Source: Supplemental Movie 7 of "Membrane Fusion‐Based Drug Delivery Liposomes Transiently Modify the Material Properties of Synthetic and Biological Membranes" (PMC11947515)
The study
The authors add positively charged liposomes to synthetic giant vesicles and to living human embryonic kidney (HEK) cells, and test cargo delivery and what the liposomes do to the target membranes.

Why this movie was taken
It is one of a series in which HEK cells receive different liposome doses; this is the 500 µM (total lipid) dose. Liposomes are DOTAP:DOPE (50:50 mole fraction), without serum pre-incubation, labelled with 0.5 mol% of the lipid dye Bodipy C16 (green). The medium is isotonic 300 mM sucrose containing 10 µM sulforhodamine B (SRB, red), a water-soluble dye used as a leakage marker because it does not spontaneously cross intact cell membranes. Single-panel confocal overlay at 37 °C; imaging began immediately after liposome addition. The printed clock runs from 0.0 to 1350.2 s over 158 frames, about 8.6 s apart. No scale bar; the usual field in this study is about 213 µm wide, not confirmed for this file.

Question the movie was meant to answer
At this dose, where do the liposome dye and SRB go over time, and does cell appearance change or stay the same?

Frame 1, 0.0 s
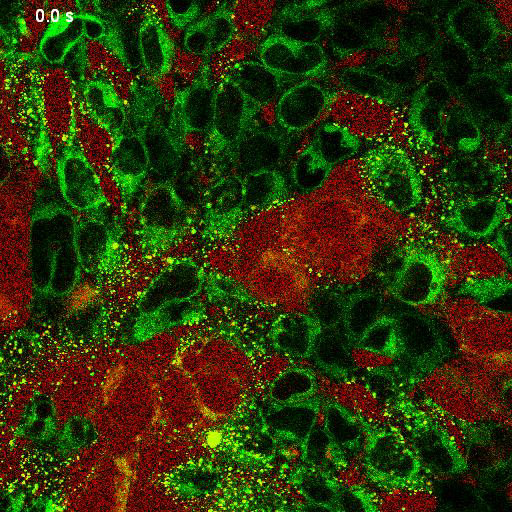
HEK cells in a crowded layer are meeting fusogenic liposomes. DOTAP gives these liposomes a positive charge that draws them to the negatively charged cell surface, and cone-shaped DOPE favours the bent intermediates of membrane fusion. Fusion would put Bodipy C16 into the plasma membrane, from which it could reach internal membranes; endocytosis would instead hold it in vesicles. SRB stays outside a cell while its plasma membrane is sealed, so the experiment asks whether this lipid load is tolerated or breaches that barrier.

At clock zero, delivery is already under way. Most cells carry Bodipy around their nuclei and through the cytoplasm, while the nuclei stay dark. That spread is more than docking alone would give and probably reflects fast fusion and lipid transfer in the short interval before the first scan. Puncta crowd cell borders and gaps, probably bound liposomes or aggregates; many carry both signals, perhaps because anionic SRB adsorbs to DOTAP.

Most cells still exclude SRB, which fills the spaces between them. However, several broad SRB-filled areas, in the centre and lower left, contain faint rounded nuclear outlines and membrane strands, so some cells there appear already permeable. Whether liposomes caused this or the cells were damaged beforehand, one frame cannot tell.

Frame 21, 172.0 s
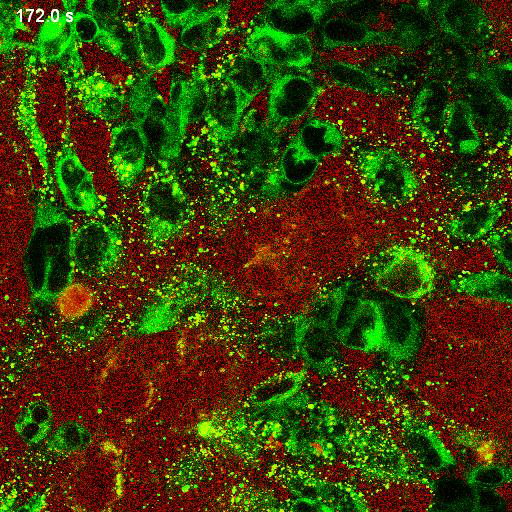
The HEK cells keep taking up liposome lipid, and no new leak can be demonstrated yet. In the cell with the thick Bodipy rim, right of centre, SRB over the nucleus stays near a fifth to a quarter of the medium level during the first minute and then climbs to a little over half by 172 s. Bodipy over the same spot more than doubles meanwhile, as if the section were rising out of the nucleus into the cell's coated top. A slow leak remains possible, but that drift explains both signals together.

In most other cells, Bodipy brightens around nuclei that still exclude SRB, so lipid delivery does not require general leakage. A compact patch grows beside one nucleus in the neighbouring cluster, perhaps dye collecting in internal membranes. Puncta also become more numerous over many cells.

SRB-poor area falls steadily, from about 57% of the field at the start to 42% by 138 s. The cells may be shrinking or losing contact, but nuclei slipping out of focus must contribute. Near the left side, an already SRB-positive body becomes a round profile about four times larger and brighter than the medium. It is probably a dying cell or bleb whose contents bind SRB; part of the growth could be the section moving toward its widest level.

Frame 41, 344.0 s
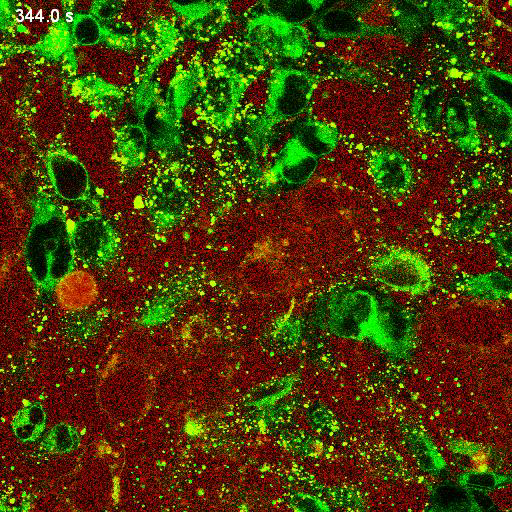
One left-hand HEK cell changes suddenly while most of the layer changes gradually. Between about 266 and 301 s the Bodipy-labelled folds crossing its dark interior smooth out, leaving a large, taut, thin-rimmed oval, and Bodipy then fades from the cell body beside it. This is probably a creased nucleus rounding up as the cell is damaged, or else a swelling vacuole. SRB inside is only about a fifth of the medium level when the oval forms and about a quarter by 344 s, so its barrier is still largely closed but may have begun to leak.

Elsewhere, SRB-poor area shrinks without a step. Cells on the left flank of the central-right cluster grade slowly toward SRB level, and the long process at upper left and much of the lower-centre group fade. So slow and widespread a loss fits the section drifting upward out of the cells, with shrinkage possible, better than sudden permeabilisation. Many upper cells still exclude SRB as Bodipy brightens around their nuclei.

Puncta become more numerous and some join into clumps, probably liposomes aggregating with each other or with anionic cell debris. The SRB-rich sphere shows a still larger section, from swelling or from that drift.

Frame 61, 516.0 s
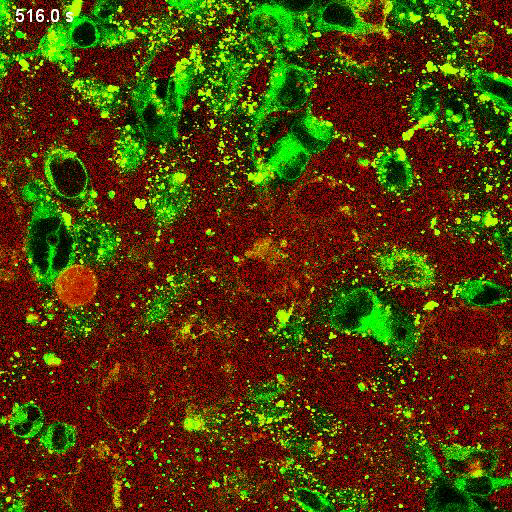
The HEK cells show little new breakdown, but the taut oval left-hand cell is slowly letting SRB in. Its interior rises from about a quarter of the medium level at 344 s to a little over a third at 516 s, while neighbouring dark compartments stay far lower. This suggests a small, persistent leak rather than an open rupture.

Near the top of the layer, right of the upper-central cell, a patch already at medium SRB level gains membrane strands carrying both dyes between about 344 and 400 s. It resembles the permeable cells already present, probably because liposomes are binding its remaining membranes. Between the upper-central cell and the bright pair, a thin Bodipy-edged compartment becomes visible from about 400 s. Bodipy clears from its middle, but SRB there stays well below the medium and is confined to slivers at the margin, so it is more likely a cell body or nucleus coming into view than a flooded cell.

Several puncta-covered upper-left cells lose their dark nuclear profiles, perhaps by rounding, although focal drift could do this.

Liposome material keeps clustering: one clump reaches the bright pair's lower edge by about 456 s and stays, consistent with electrostatic adhesion without immediate lipid mixing. The SRB-rich sphere barely grows now.

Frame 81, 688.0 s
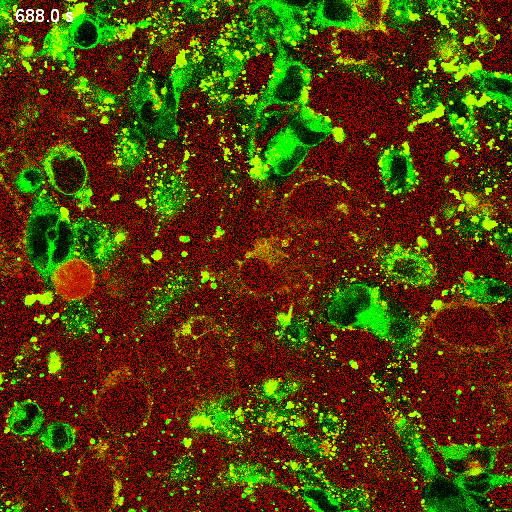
The HEK layer holds leaky cells, sealed cells and at least one in between. The taut oval left-hand cell continues to fill slowly, its interior reaching about half the medium SRB level by 688 s. The bright pair, the central-right cluster and many upper cells keep SRB-poor nuclei. An isolated cell to the right of the pair shows a stronger Bodipy band around a clearer dark nucleus, so it continues to gain or redistribute lipid while its barrier holds.

In the already leaky cells, outlines carrying both dyes sharpen, notably just below the pair and at the right side. Their remaining membranes probably bind more liposomes and SRB, although focal drift could help.

Liposome clumps keep coarsening. One builds at the pair's right tip by about 662 s without visible SRB entry, so a large attached deposit is not immediately lethal. Above the left-hand cell with the large dark cavities, beside the oval cell, a small Bodipy-rich body rounds up around a dark, SRB-poor interior, perhaps a bleb. The SRB-rich sphere holds its size, supporting a halt in swelling.

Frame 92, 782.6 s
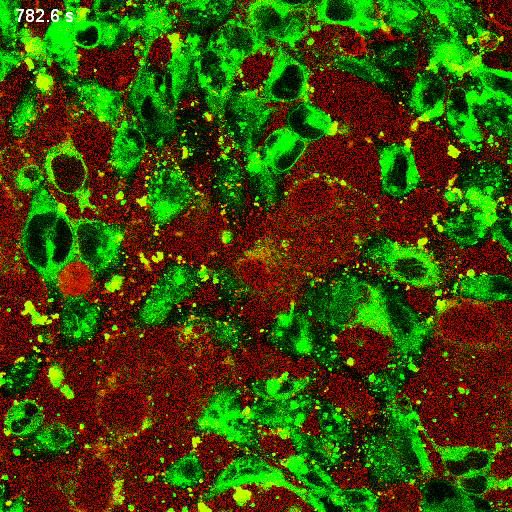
The HEK cells changed little up to about 774 s. The layer that then reappears within 8.6 s must be a refocus, because cells cannot regrow across the field so fast. It mainly affects SRB: the area excluding it jumps from 12% to 38%, while Bodipy largely keeps the previous view. The focus therefore probably moved between the two channel scans, and their overlay is not matched in height.

At the lower SRB level many attached cells still exclude the dye, including the left flank of the central-right cluster and the lower-centre group. Much of their apparent loss was thus upward focal drift. The thick-rimmed cell right of centre also excludes SRB, at about 30% of the medium against nearly the full level at 344 s, so its barrier has held. The sphere's smaller section shows that its apparent size also depends on height.

Real leakage remains. The broad SRB-filled areas at the centre, lower left and right persist in both planes. The taut oval left-hand cell reads about half the medium level at either height, while truly sealed nuclei turn darker, so its slow filling is not a focus effect.

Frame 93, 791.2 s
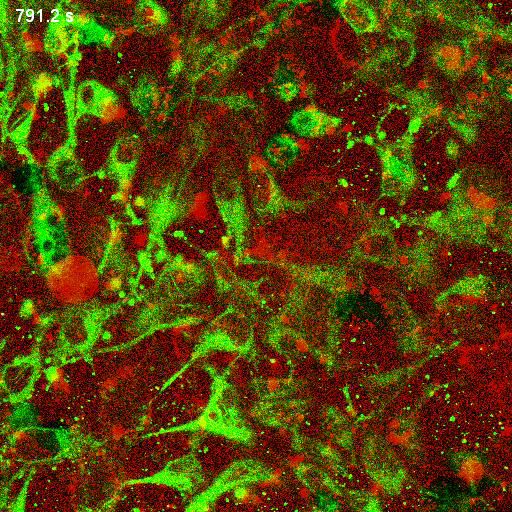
The HEK cells are seen at two heights at once rather than in a new state. The Bodipy scan has dropped near the substrate, where processes and broad sheets appear within 8.6 s, far too fast for spreading. The SRB scan has already moved back above most cell bodies, so the two signals cannot be compared point by point.

Bodipy labels long tapering processes, faint streaks and thin sheets, so lipid dye has reached the thin parts of the cells, as fusion and spread along continuous membranes would allow. The left-hand cell contains several small dark cavities at this depth, probably vacuoles. Coarse liposome clumps are few here in the Bodipy scan, so most of the deposits sit higher.

The compact SRB-rich bodies beside many cells are probably those liposome clumps, caught by the SRB scan at the upper level and therefore lacking their Bodipy partner, rather than blebs. SRB-poor area falls to about 3% for the same reason, so no new leakage is shown. The sphere's larger section likewise reflects a higher cut, not growth.

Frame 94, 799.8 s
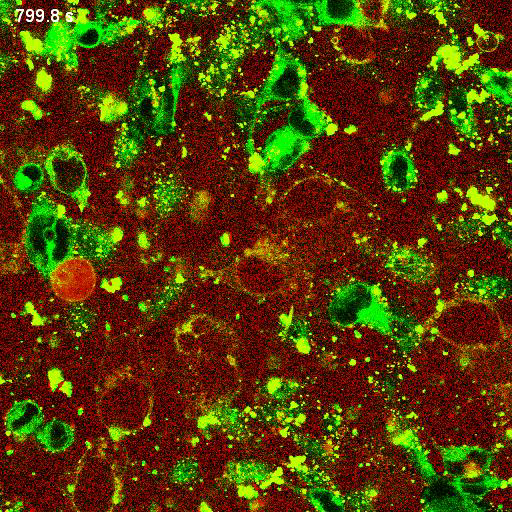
The HEK cells show no resolvable new response in these 8.6 s. The Bodipy section has returned to the upper part of the layer, where rounded cell bodies replace the thin processes, and the two scans again match in height. Dark, SRB-poor nuclei show clearly in the upper-central cell, the bright pair and the isolated cell beside it. SRB-poor area recovers to about 9% of the field, so its scarcity in the last note came from the plane, not a wave of leakage.

Leaky cells stand out at this height as large rounded outlines filled to about medium level with SRB, their thin rims dotted with both dyes. They are probably swollen, permeabilised cells, their exposed nuclei or large blebs rising above the layer, still binding liposomes. Coarse liposome clumps with both dyes also abound here but were scarce in the Bodipy scan near the substrate, supporting deposition mainly on upper cell surfaces.

The left-hand cell with the Bodipy-rich strand still contains two large SRB-dark cavities, so these compartments remain closed to the medium.

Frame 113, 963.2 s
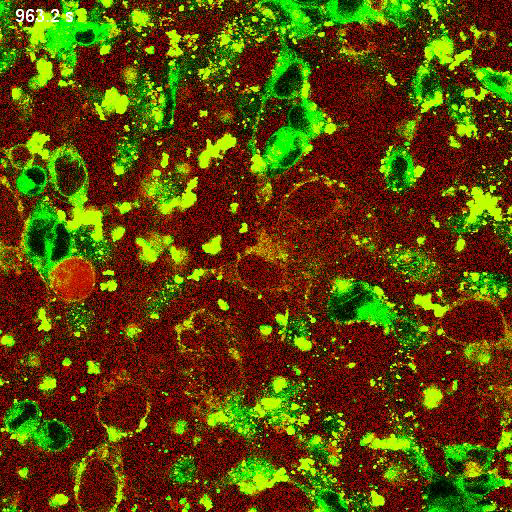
The HEK cells mostly hold their barriers while liposome aggregates rain onto them. Clumps near the vacuolated left-hand cell first appear blurred, then sharpen: one arrives from about 851 s and is compact against the cell by about 912 s, and a long one nearby becomes sharp by about 937 s. They are probably settling from the medium, so deposition now adds to the clumping on cell surfaces inferred earlier. The mismatch between Bodipy and SRB at arriving edges probably reflects movement between channel scans.

The coated left-hand cell keeps both cavities SRB-dark, and the bright pair and upper-central cell also keep dark nuclei, so heavy contact still does not cause immediate leakage. In the slender upper-left cells, one dark nuclear profile is lost beneath puncta, perhaps through damage or a slight focal change.

Leaky outlines persist, and the lower-left rim carries more of both dyes, consistent with further liposome binding. A small SRB-filled ring, probably a bleb, appears near the left edge by about 912 s. The sphere keeps its size.

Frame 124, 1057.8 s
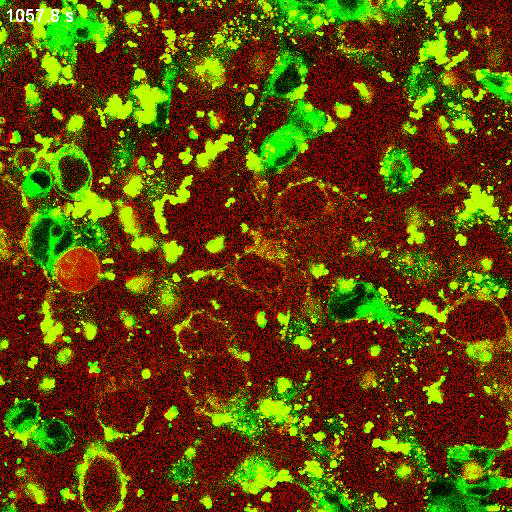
The medium keeps delivering liposome aggregates faster than the HEK cells can absorb them, so the excess lipid piles up on the cells. Beside the slender upper-left cell, separate clumps grow and merge by about 1023 s into one mass over its flank, while a chain assembles nearby by about 980 s. Another clump arrives blurred by about 1041 s and then sharpens, supporting continued settling.

No new abrupt flooding with SRB is evident. In the left-hand cell with two cavities, the small ring in the strand between them looks darker inside and more sharply Bodipy-rimmed, but a ring has been visible there since the first frame and is not clearly larger. It is therefore not a new vacuole; the strand and ring could be a stable fold between lobes of a nucleus or a membrane between vacuoles. All these compartments remain SRB-poor.

The bright pair and the isolated cell to its right gradually lose their clear dark nuclear profiles as Bodipy signal covers them. Several puncta-covered patches fade too, so slight upward drift through the layer is likelier than nuclear dye entry. In the leaky group, a second lower-centre outline becomes rounder and clearer, and the lower-left rim thickens with both dyes, consistent with permeable membranes still binding liposomes.

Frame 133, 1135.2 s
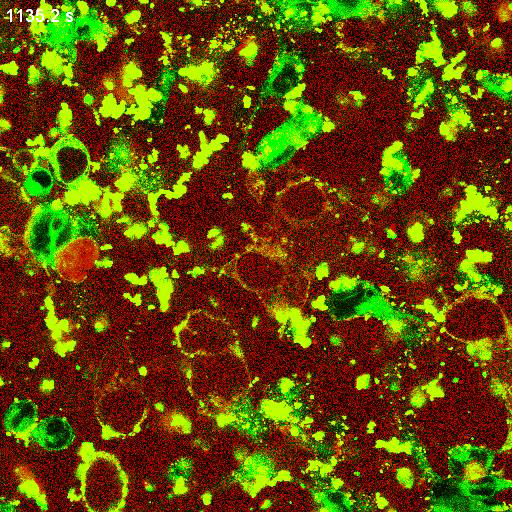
Liposome lipid still builds up mainly as aggregates on the HEK cells, and the clearest change is a sudden local one. The SRB-rich sphere against the vacuolated left-hand cell stays round until about 1118 s, then becomes lobed and indented by 1135.2 s. A taut bleb or dying cell may have lost tension through partial rupture, but its contents stay brighter than the medium, consistent with SRB bound inside. Over the same 17 s the adjoining cell's cavities narrow and Bodipy signal spreads across them. Because both change together, the pair may instead have shifted or tilted; no SRB visibly floods the cavities.

A clump caps the isolated cell right of the bright pair from about 1083 s, and another lands beside the central leaky outlines after 1118 s, while clumps near the left-hand cells link into chains. The leaky outlines persist. The central-right cluster and the small lower-left pair still keep SRB out, so continuing deposition brings no general second wave of leakage.

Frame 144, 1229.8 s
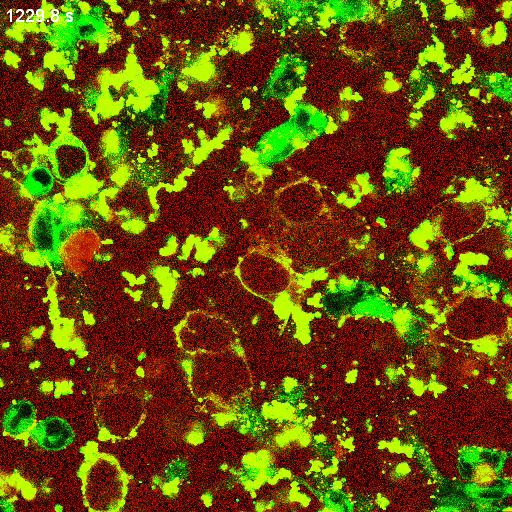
Leaky HEK cells are still remodelling while liposome deposits build up over cells that have kept their barrier. Right of the isolated cell, a small SRB-bright ring appears between about 1195 and 1213 s and becomes a much larger, thin-rimmed, SRB-filled outline by 1229.8 s. Because the other outlines barely change size, this is probably a permeable bleb or swollen cell bulging up into the plane, its cap sectioned first and its wider part next. Local tilt remains possible.

Just below the centre, a leaky outline gradually gains a continuous rim carrying both dyes as aggregates join it, consistent with liposomes adsorbing to its remaining membrane.

The central-right cell stays SRB-poor, but its Bodipy-rich tapering end becomes compact, perhaps retracting. In the bright pair, the upper cell shows a small dark compartment, possibly a vacuole. The vacuolated left-hand cell's remaining large cavity does not flood, and the lobed SRB-rich sphere keeps its contents, so its deformation caused no major emptying.

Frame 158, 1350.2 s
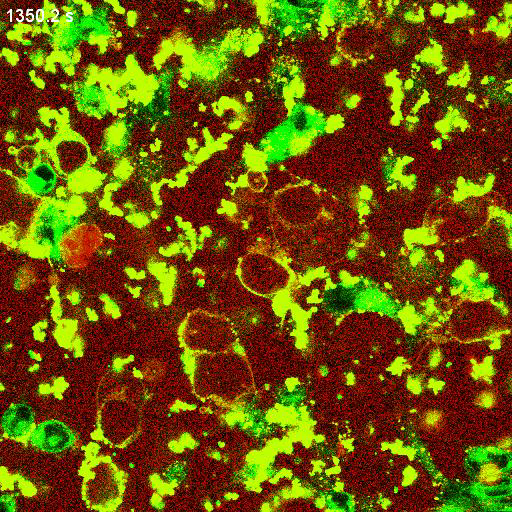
The HEK layer ends as a mosaic of leaky and sealed cells, with liposome lipid still accumulating outside both. A broad aggregate settles over the upper-left cells by about 1290 s and then spreads, suggesting that more lipid is present than the cells can absorb.

The taut oval left-hand cell, whose SRB had been creeping upward, now reaches about the medium level, so its slow leak has ended in equilibration. Its section is shrinking, so some signal from surrounding medium may add to this last step. Just below the central-right cell, a curved rim carrying both dyes borders an SRB-filled interior by 1350.2 s, probably a leaky cell or bleb collecting liposomes. Several lower-left outlines narrow while the upper-central and isolated cells lose nuclear detail, so upward focal drift probably contributes.

The small Bodipy-rich body at the left stays dark inside beside an SRB-filled neighbour, and the lower-left pair and central-right cell also exclude SRB. Bodipy uptake therefore still does not require leakage. The left-hand cell's remaining cavity narrows without clear flooding as deposits cover it, and the lobed sphere retains its SRB. The central-right cell's Bodipy-rich end is broad again, weakening my suggestion of retraction.

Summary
Cationic DOTAP draws the liposomes to the negatively charged HEK surface, and DOPE favours membrane fusion. At 0.0 s most cells already carried Bodipy around their nuclei and excluded SRB, while some central and lower-left cells were already SRB-filled. SRB-poor area then fell steadily as the section drifted upward. At 782.6 s a lower SRB section showed many attached cells, including one right of centre that had seemed to leak, still excluding the dye. At 791.2 s the Bodipy scan lay near the substrate and the SRB scan above the cells. One leak was followed on camera: a left-hand cell became a taut oval between 266 and 301 s, and its SRB rose from about a fifth of the medium level to half by 688 s and nearly all by 1350.2 s. From about 850 s aggregates settled, merged and coated the cells; two-dye deposits covered about 1% of the field at first and 22% at the end. Leaky outlines gained rims carrying both dyes, and one SRB-rich body turned lobed by 1135.2 s. Leaky and SRB-excluding cells still coexisted at the end.

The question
The movie answers this partly. Bodipy spreads through the cytoplasm, around nuclei and into thin processes of many cells (0.0, 782.6, 791.2 s) and increasingly sits in surface aggregates (1057.8, 1350.2 s). Fusion is plausible but not proven: in earlier work about 5 mol% of a chromophore lipid switched DOTAP/DOPE uptake from endocytosis to fusion (PMC5855568), ten times the dye content here, and dye transfer without full fusion is also possible. SRB stays in the medium around sealed cells, fills a leaky subset, and marks aggregates and permeable membranes. Appearance does change: deposits thicken, leaky outlines sharpen, and blebs or swollen bodies appear. How many cells rounded or became leaky is unclear, because focus drifted and some leakage preceded the first frame. In the paper's liposome-free movie the HEK cells keep SRB out for over 30 minutes, apart from an SRB-bright body present from the start, though SRB-poor area there also falls, from 40% to 28%.

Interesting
1. Some rims that collect liposomes in leaky areas are probably nuclear envelopes rather than swollen cells or blebs. Near the centre, at 1350.2 s, a two-dye ring lies inside a fainter beaded outline, and the 100 µM movie shows an SRB-filled cell body around a similar ring. Liposomes would then be passing a widely open plasma membrane. Moderate confidence; test with lamin-reporter and plasma-membrane markers in z-stacks.

2. The oval cell's leak is slow, taking many minutes, and reads the same at two heights at 782.6 s. Its neighbour's cavities stayed SRB-poor at least to 1057.8 s, so the rise was not general background. If the oval is a nucleus, so slow an entry suggests a small plasma-membrane leak upstream. Fairly confident of the leak before 800 s, less of its final stage and the oval's identity; test with a nuclear marker and SRB tracers of different size.

3. The sphere stays brighter in SRB than the medium even after deforming, so its contents probably bind SRB. Similar SRB-bright bodies occur without liposomes, so it may be a cell that was dying beforehand. Fairly confident about retention, unsure of identity; test by SRB washout, photobleaching recovery, annexin V and DNA staining, with imaging before liposome addition.

